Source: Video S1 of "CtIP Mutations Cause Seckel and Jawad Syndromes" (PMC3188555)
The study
The authors look for mutations in the CtIP gene in families with inherited microcephaly, and test in human cells how full-length and C-terminally truncated CtIP behave after DNA damage. CtIP takes part in processing DNA double-strand breaks.

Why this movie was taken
It is the full-length (wild-type) CtIP case, to be compared with a companion movie of the truncated protein. Live human U2OS osteosarcoma cells stably express siRNA-resistant GFP-tagged full-length CtIP (green). In the matching figure, endogenous CtIP was depleted by siRNA two days earlier; the caption does not say whether this was done here. Cells were pre-sensitised with BrdU for 24 h, and a 405 nm laser on a confocal microscope was used to make tracks of DNA damage. Single panel, GFP only, 20 frames taken at maximum acquisition speed. The frame interval, the time since irradiation and the scale are not given.

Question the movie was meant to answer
After laser damage, does the distribution of GFP-tagged full-length CtIP change in these cells, and if so where and how fast?

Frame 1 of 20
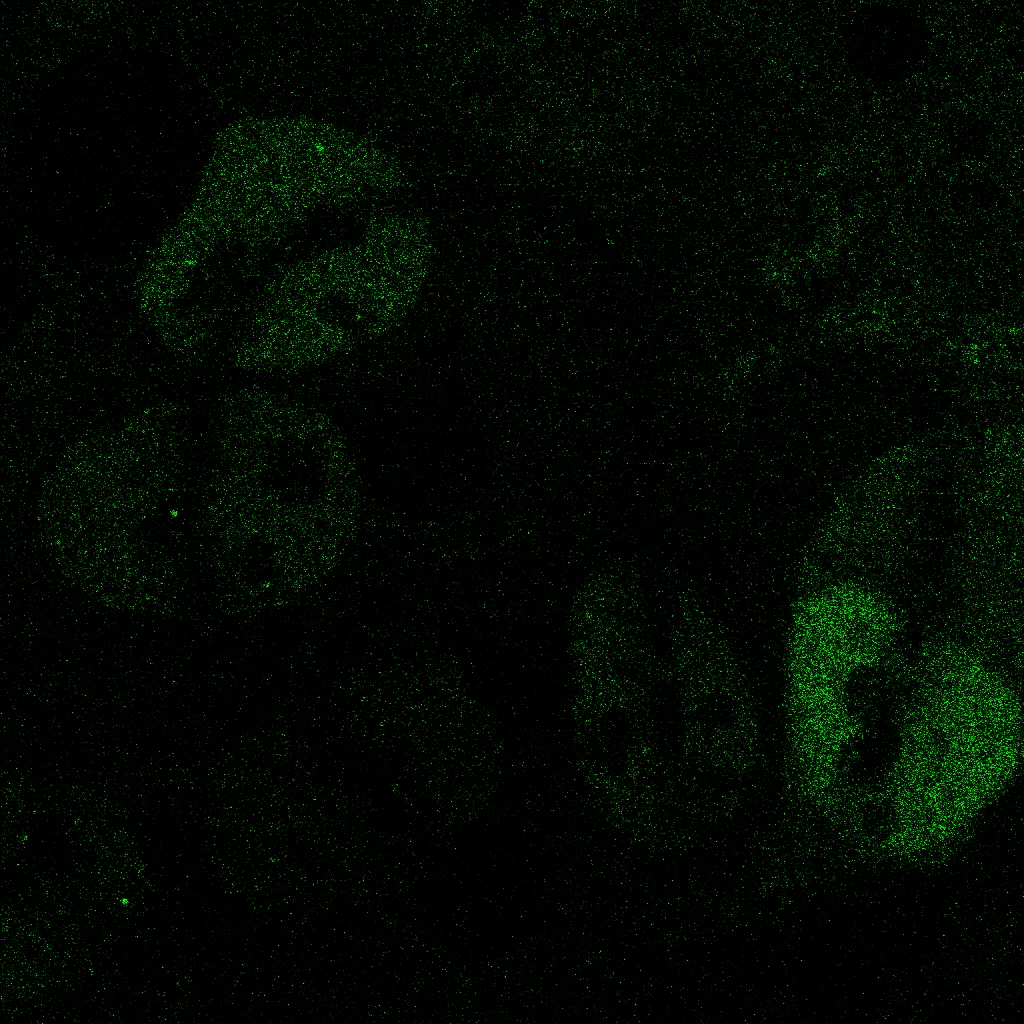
These human U2OS cells carry full-length CtIP tagged with GFP, so the signal reports where this resection factor resides. In other work, CtIP acts with the MRE11-RAD50-NBS1 complex to start trimming double-strand break ends, mainly in S and G2. The single-stranded DNA this exposes is coated by RPA, which supports ATR checkpoint signalling and homologous recombination. BrdU in the DNA sensitises it to the 405 nm laser, so breaks form along a narrow track, and the experiment asks whether CtIP gathers there.

At this point CtIP is mostly spread through the nucleoplasm, much of it probably mobile, with little in the cytoplasm. It is low in rounded areas that are probably nucleoli. Nuclei differ strongly in brightness, most likely through unequal expression of the transgene. A few nuclei hold tiny bright spots, perhaps spontaneous repair or replication-associated foci, or simply aggregates.

No nucleus yet shows a line enriched in CtIP. Several instead have a band of low signal through or beside them, which could be GFP bleached by the damaging laser, though nucleoli or gaps between neighbouring nuclei could explain some. If these bands are tracks, damage has already been inflicted and CtIP has not visibly accumulated on it.

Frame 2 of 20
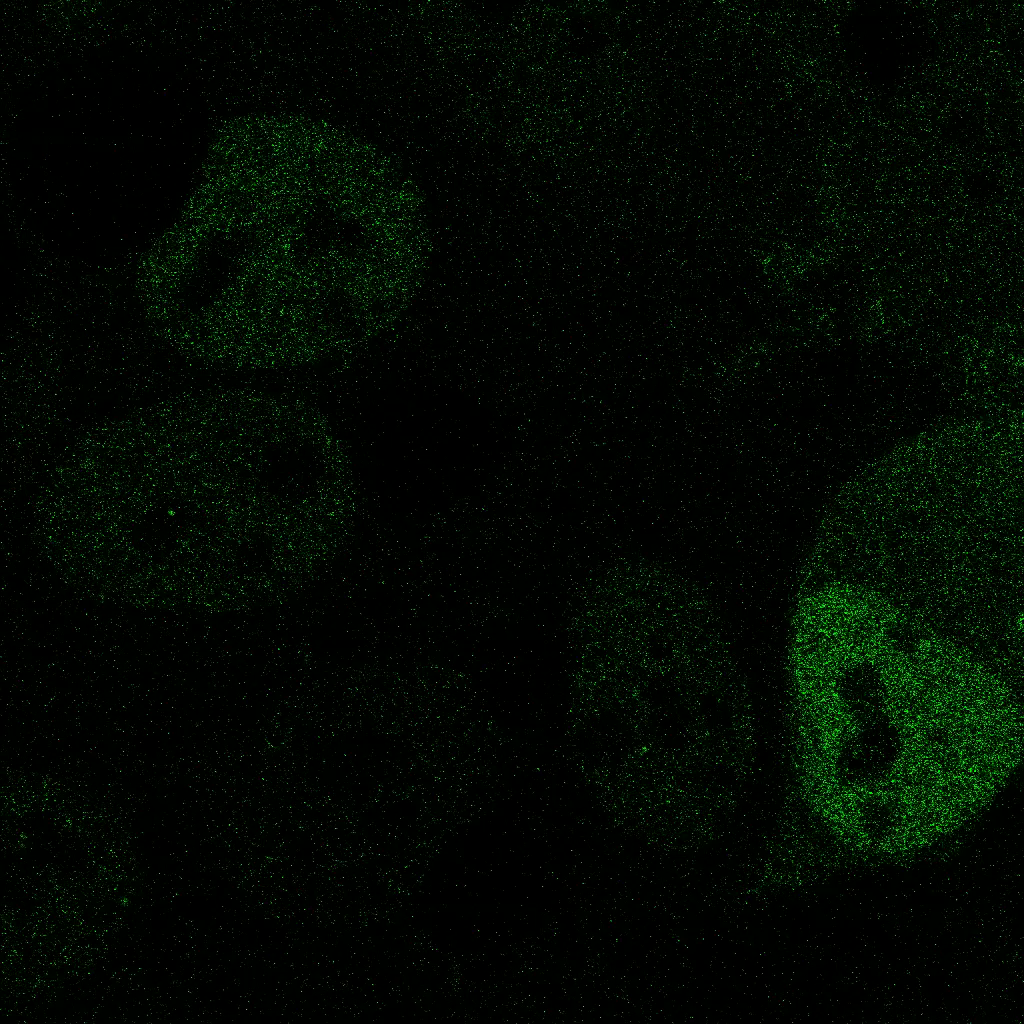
Mobile CtIP has flowed back into the irradiated strips, within a single frame interval. The low-signal bands crossing at least five nuclei have filled to about the level of the surrounding nucleoplasm, while the rounded gaps, most likely nucleoli, stay dark. This settles the earlier doubt: the bands were mostly laser-bleached tracks, and the two halves that looked like possible neighbours are single nuclei.

Such fast refilling probably means that most CtIP diffuses freely or binds only briefly, so unbleached molecules mix in from both sides. The flanks look slightly dimmer in the upper-left nucleus, which fits this sharing, although some GFP recovering from a reversible dark state could contribute.

Refilling is not yet recruitment, because no track is clearly brighter than its surroundings. CtIP can reach the damaged chromatin, but retention there, probably by binding to repair factors or DNA ends, is not visible so far. A few tiny spots have faded or appeared, too faintly to interpret.

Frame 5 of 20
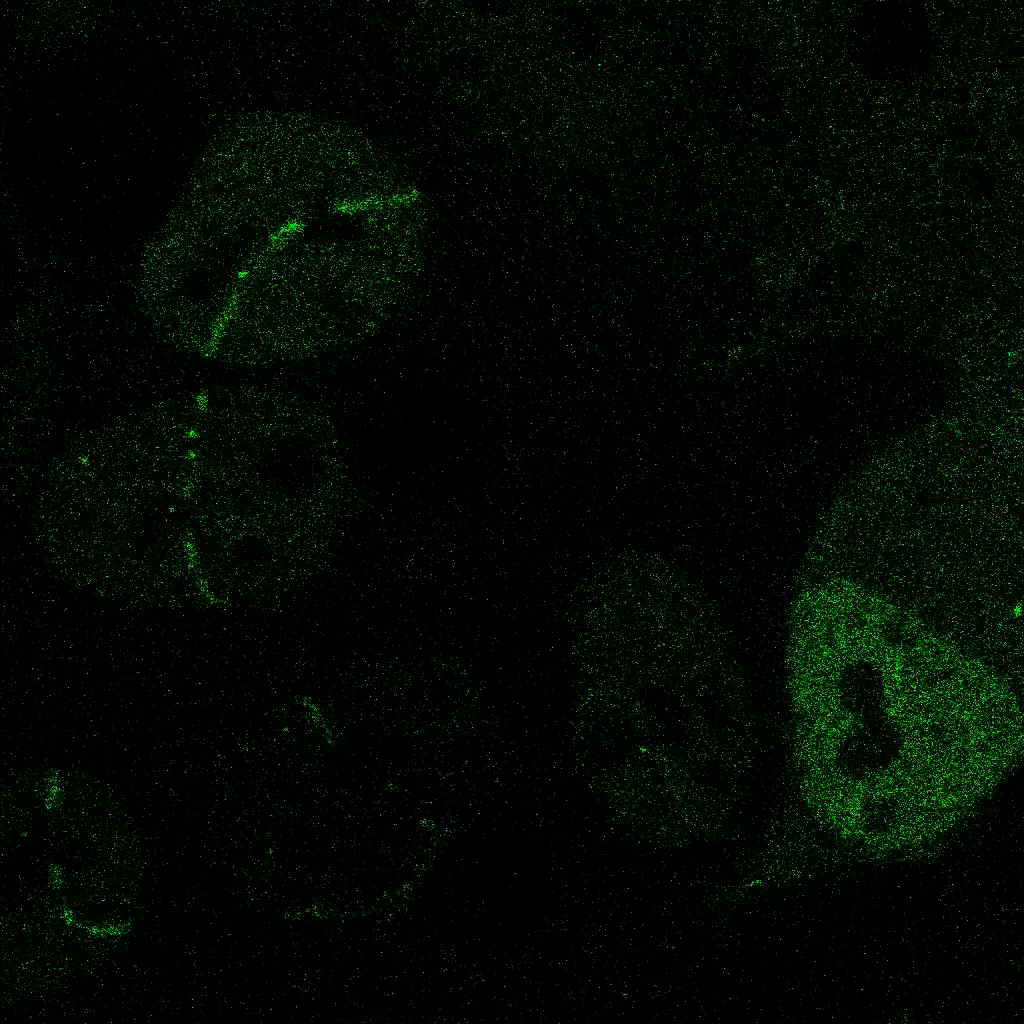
CtIP is now being retained on the damaged chromatin, so refilling has become true recruitment. A faint line emerges in the upper-left nucleus one frame after refilling; averaged along their later paths, three other nuclei are probably starting then too. By the next frame all four have visible tracks above their nucleoplasm, and all have strengthened since. GFP recovery alone would not exceed the surroundings.

Because CtIP had already mixed back in, the lag suggests that diffusion was not limiting and that binding sites had to form or mature. In other work, CtIP recruitment to breaks depends on NBS1 and ATM (PMC3585124), and on RAD50 in U2OS cells damaged by a similar BrdU and 405 nm method (PMC4643306); none of these is visible here. The upper-left nucleoplasm dims slightly as its track brightens, consistent with capture from the mobile pool, though imaging bleaching may add to this.

The tracks break at nucleoli and look beaded elsewhere, probably reflecting uneven chromatin or break density. The brightest nucleus shows only a hint of a line beside its nucleoli, perhaps masked by abundant free CtIP. Its dimmer neighbour shows no clear track although its strip was strongly bleached; cell-cycle stage or lower damage could explain that.

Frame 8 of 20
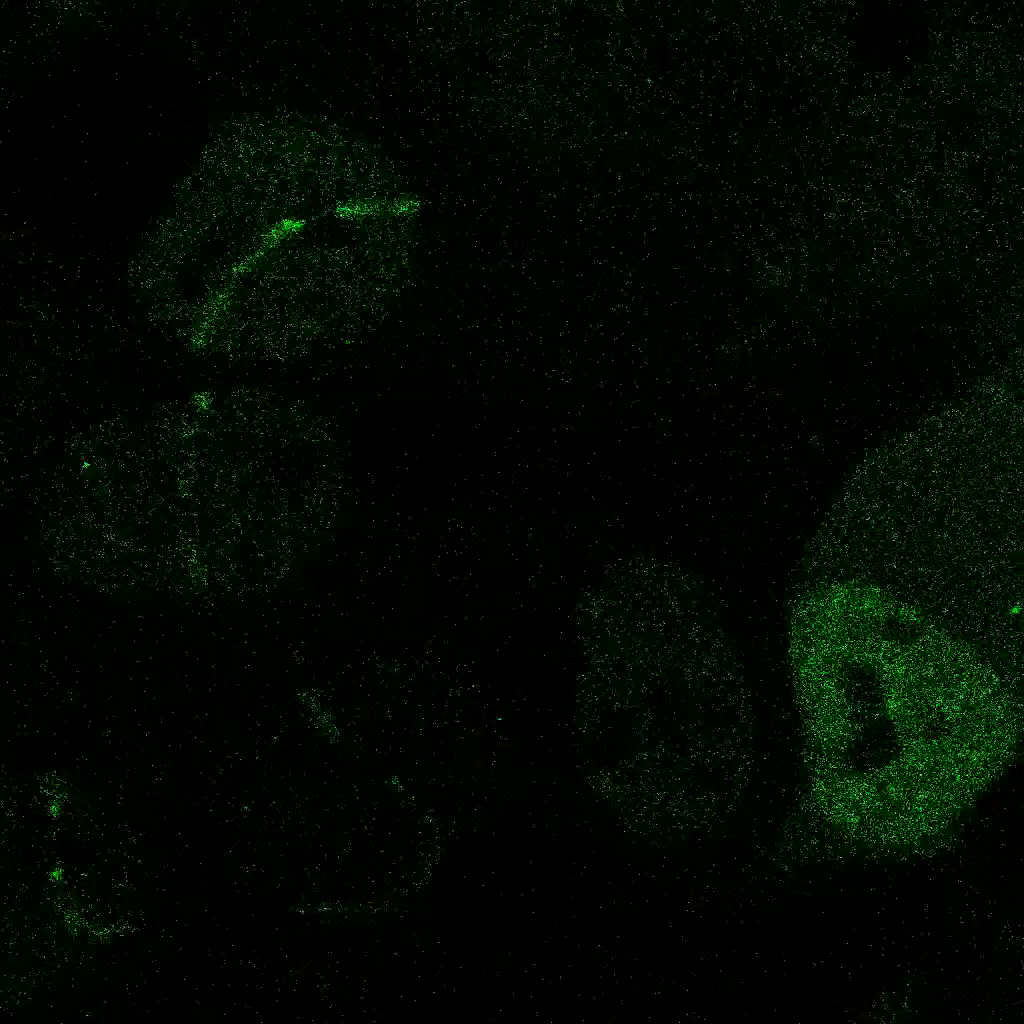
CtIP keeps building up on the damaged chromatin of the upper-left nucleus, where the track rises from about three to four times the nucleoplasm and then levels off over the last two frames. In the other three nuclei the track signal only flickers, with no clear net gain. All four keep tracks in the same places, still interrupted at nucleoli, so CtIP remains confined to the irradiated chromatin rather than spreading through the nucleus.

In the nucleus below the upper-left one, the track weakens, returns and weakens again within three frames. Its beads reappear in the same places, and a compact CtIP spot beside a nucleolus there drops out of view at the first of these dips, so a focal shift is more likely than CtIP leaving and rebinding. The softer, wider line there now probably has the same cause, so real binding in these nuclei could be hidden.

The upper-left nucleoplasm has dimmed slightly again, while the brightest nucleus, its dimmer neighbour and the dim nucleus beside it hold their level. That difference argues against general bleaching as the main cause and supports capture from the mobile pool. The brightest nucleus still has no convincing line, and its dimmer neighbour has none.

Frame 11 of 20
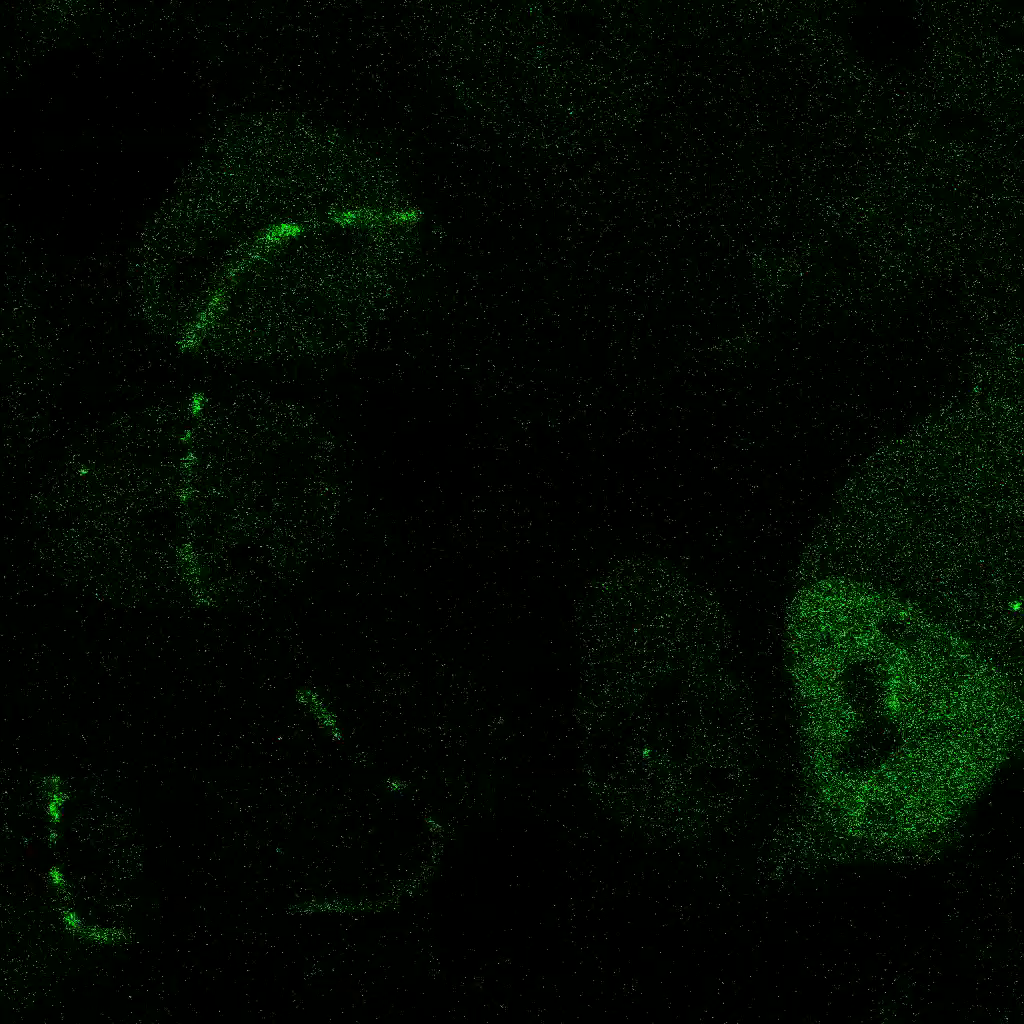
CtIP remains anchored to the damaged chromatin and is probably still accumulating there. All four tracks stand out more strongly from their nucleoplasm than three frames ago, first in the lower-left nucleus, and by now in the one below the upper-left, whose faded line returns as a beaded row in the same place. Sharper focus explains part of this, so the gain cannot be read as pure binding.

The brightest nucleus now supports the masking idea: a short CtIP-enriched strip beside its nucleoli recurs in place and is clearest here, so I would now count it as a probable fifth responder. Conversely, the faintest nucleus shows an arc of CtIP with almost no nucleoplasmic signal, suggesting that scarce CtIP is efficiently retained at breaks.

The dim nuclei beside the brightest one still lack a track. A single compact spot in one of them brightens again where it already sat in the first frames, before any track formed, so it is more likely a pre-existing focus or aggregate than recruitment to the laser line.

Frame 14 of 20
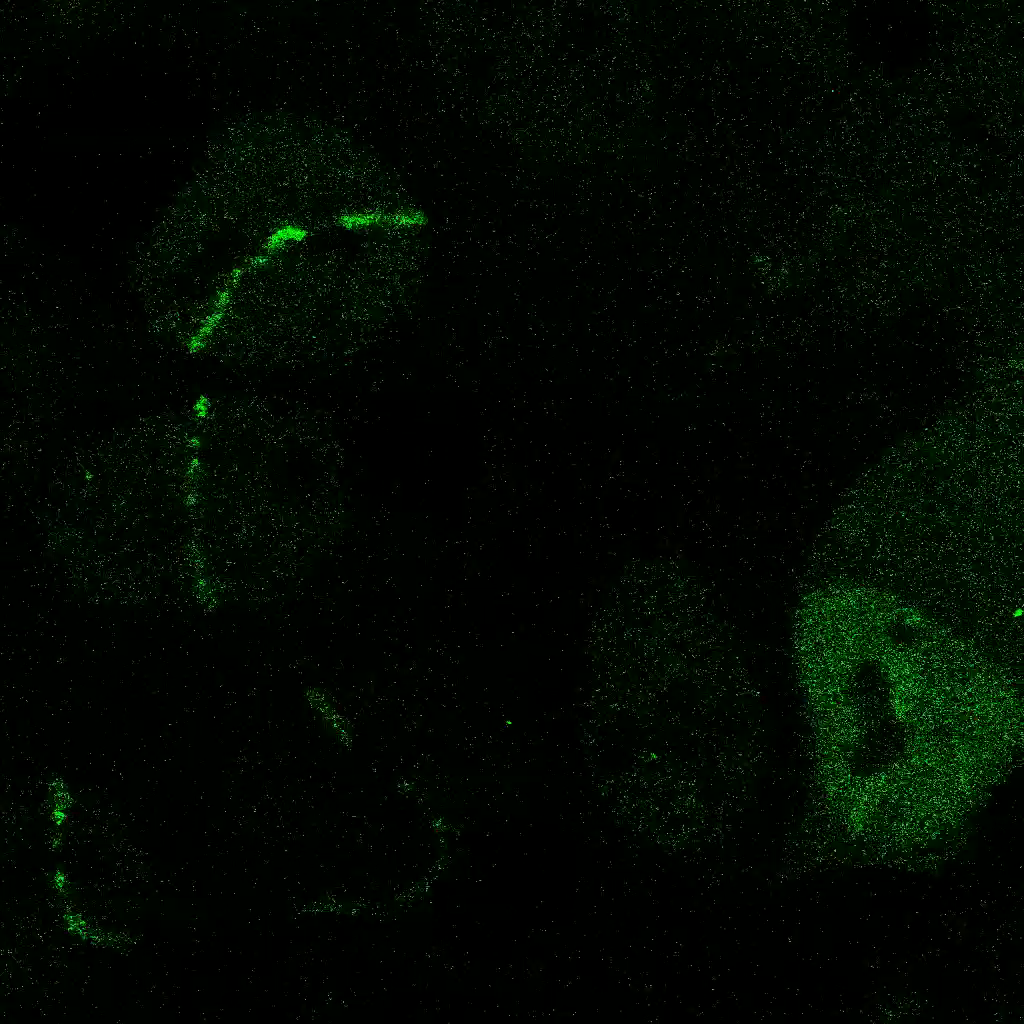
CtIP stays bound to the damaged chromatin, but the nuclei no longer change together. In the upper-left nucleus, CtIP becomes more concentrated in a narrower track against a nucleoplasm that is no brighter, so accumulation may be continuing there. The lower-left nucleus and the faintest one lose track signal abruptly in one frame and regain only part of it. Such a sudden, partly reversible drop suggests a focus shift across cells at different heights, more than CtIP release, although bleaching of retained molecules could contribute.

The narrow tracks show no visible spread of CtIP into neighbouring chromatin. Resection, if under way, would probably extend over distances too short to resolve here.

The brightest nucleus is now a stronger fifth responder: its strip beside the nucleoli persists, and a second enriched patch near its lower edge roughly continues that line. The spot in the dim nucleus beside it fades and returns in place, so it is probably a real focus or aggregate, but that nucleus still has no track.

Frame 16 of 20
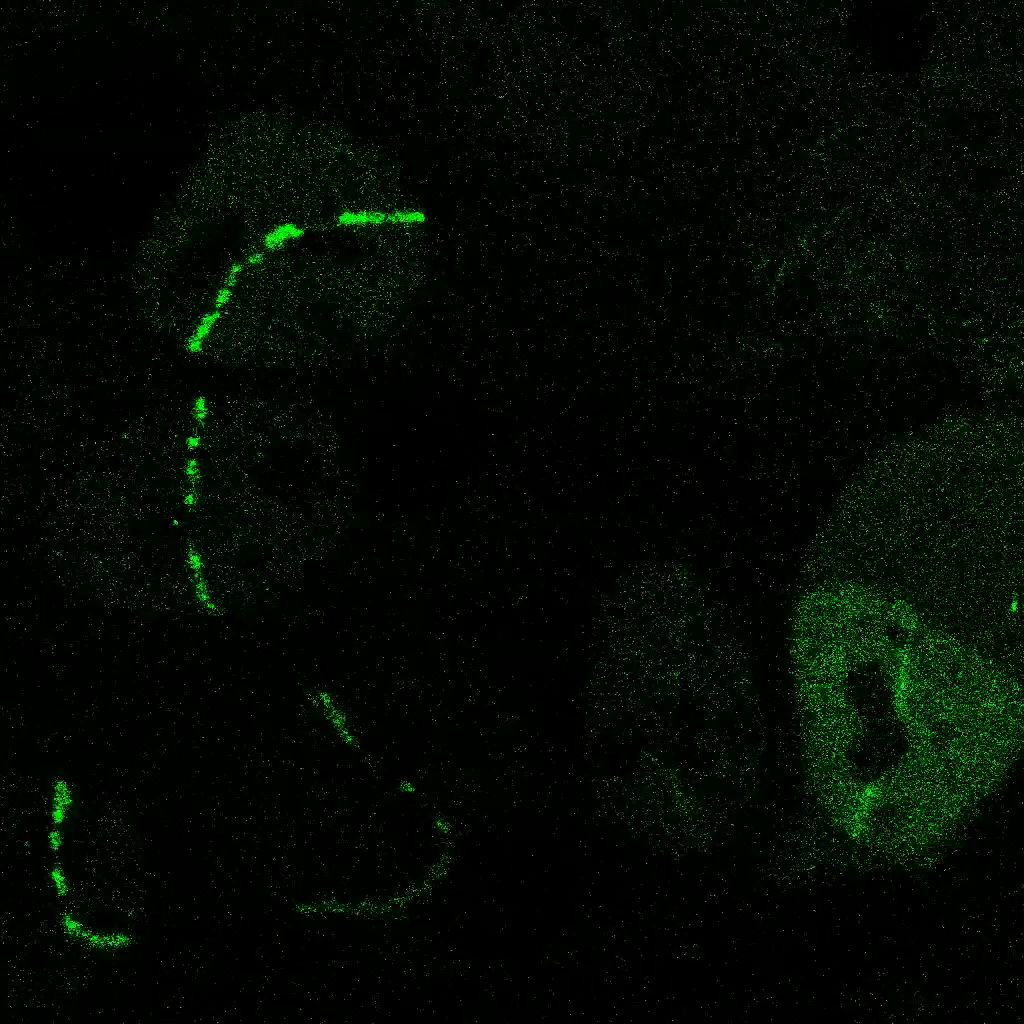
CtIP now stands out far more strongly on the damaged chromatin: in a single frame all four clear tracks gain roughly 40-50 percent together, and the three weaker ones rise again in the next. The lower-left and faintest nuclei not only regain what they had lost but exceed their earlier peaks, in the same places, which supports a focus shift over CtIP release or permanent bleaching as the main cause of that drop.

Such a simultaneous jump, with nucleoplasmic CtIP little changed, is better explained by a changed focal plane than by sudden binding. In the nucleus below the upper-left one, a compact spot beside a nucleolus that was lost after the fifth frame returns, while another spot that had since been visible disappears. That nucleus is therefore probably seen again near its starting depth, yet its track carries about three times the excess CtIP it had when it first appeared, so real accumulation has continued. Its CtIP resolves into discrete clusters at the same sites as before, which probably mark chromatin with more breaks or binding sites.

The brightest nucleus now shows CtIP in two aligned segments flanking its nucleoli, making it a convincing fifth responder. The dim nucleus beside it shows a faint streak and weak spots roughly in line with it on the once-bleached path, only a tentative sixth; its older, separate spot has faded. The dimmer neighbour still lacks a track.

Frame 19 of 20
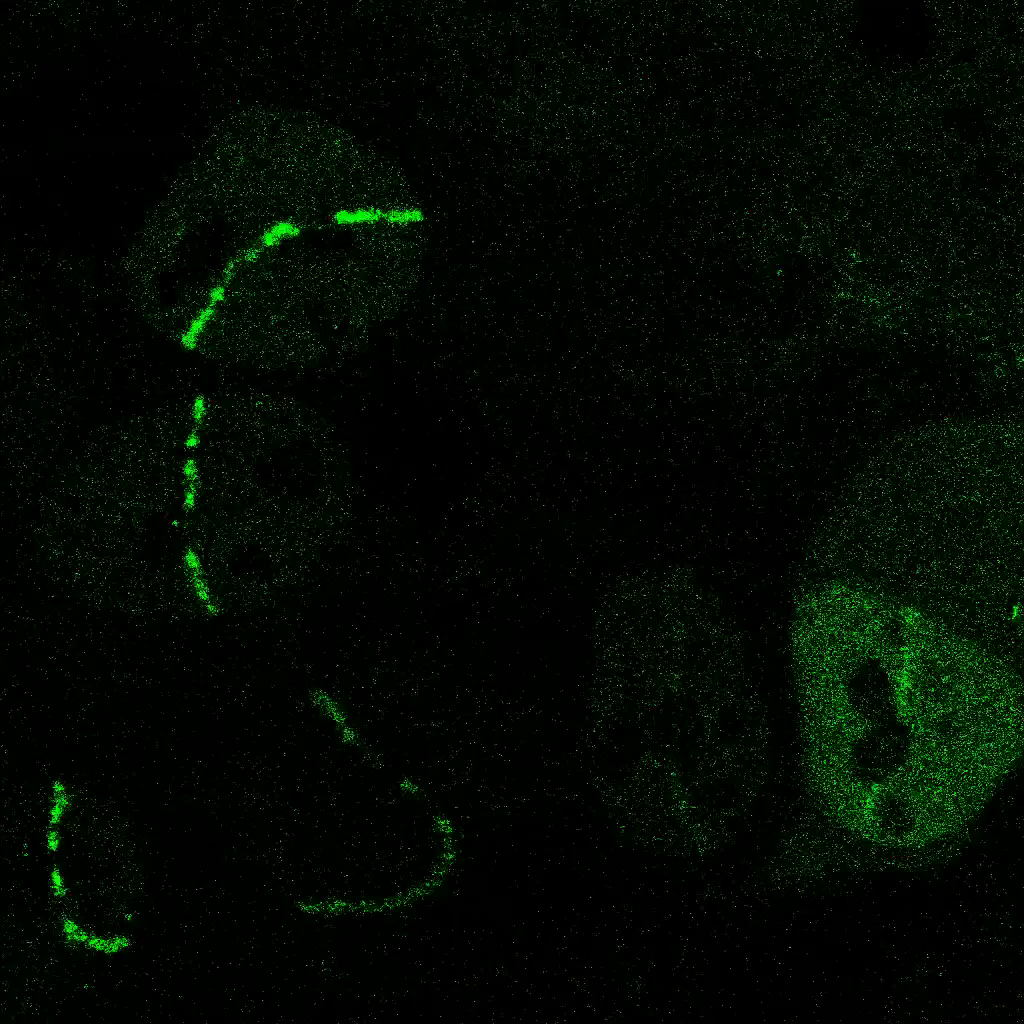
CtIP is now held on the damaged chromatin in what looks close to a steady state. The four clear tracks keep their positions and gaps; the upper-left track is essentially flat, while the other three have crept up by roughly 10-20 percent, so slow net binding may continue. The nucleoplasmic pool stays about level, so release and capture may be roughly balanced, although bleaching or focus changes could mask or mimic small gains, and exchange of individual molecules cannot be seen.

In the nucleus below the upper-left one, CtIP clusters persist at the same sites, so the clustering reflects stable local differences in breaks or binding sites rather than noise.

The dim nucleus beside the brightest one keeps its faint streak in place, making it a probable sixth responder with weak recruitment. The brightest nucleus retains its upper strip; its lower segment shortens as a nucleolus-like gap becomes clearer there, probably a focus shift. Its dimmer neighbour has no track along its once-bleached strip. The compact CtIP spot at the field edge lies well off that strip and was there before any track formed, so it is probably an independent focus or aggregate.

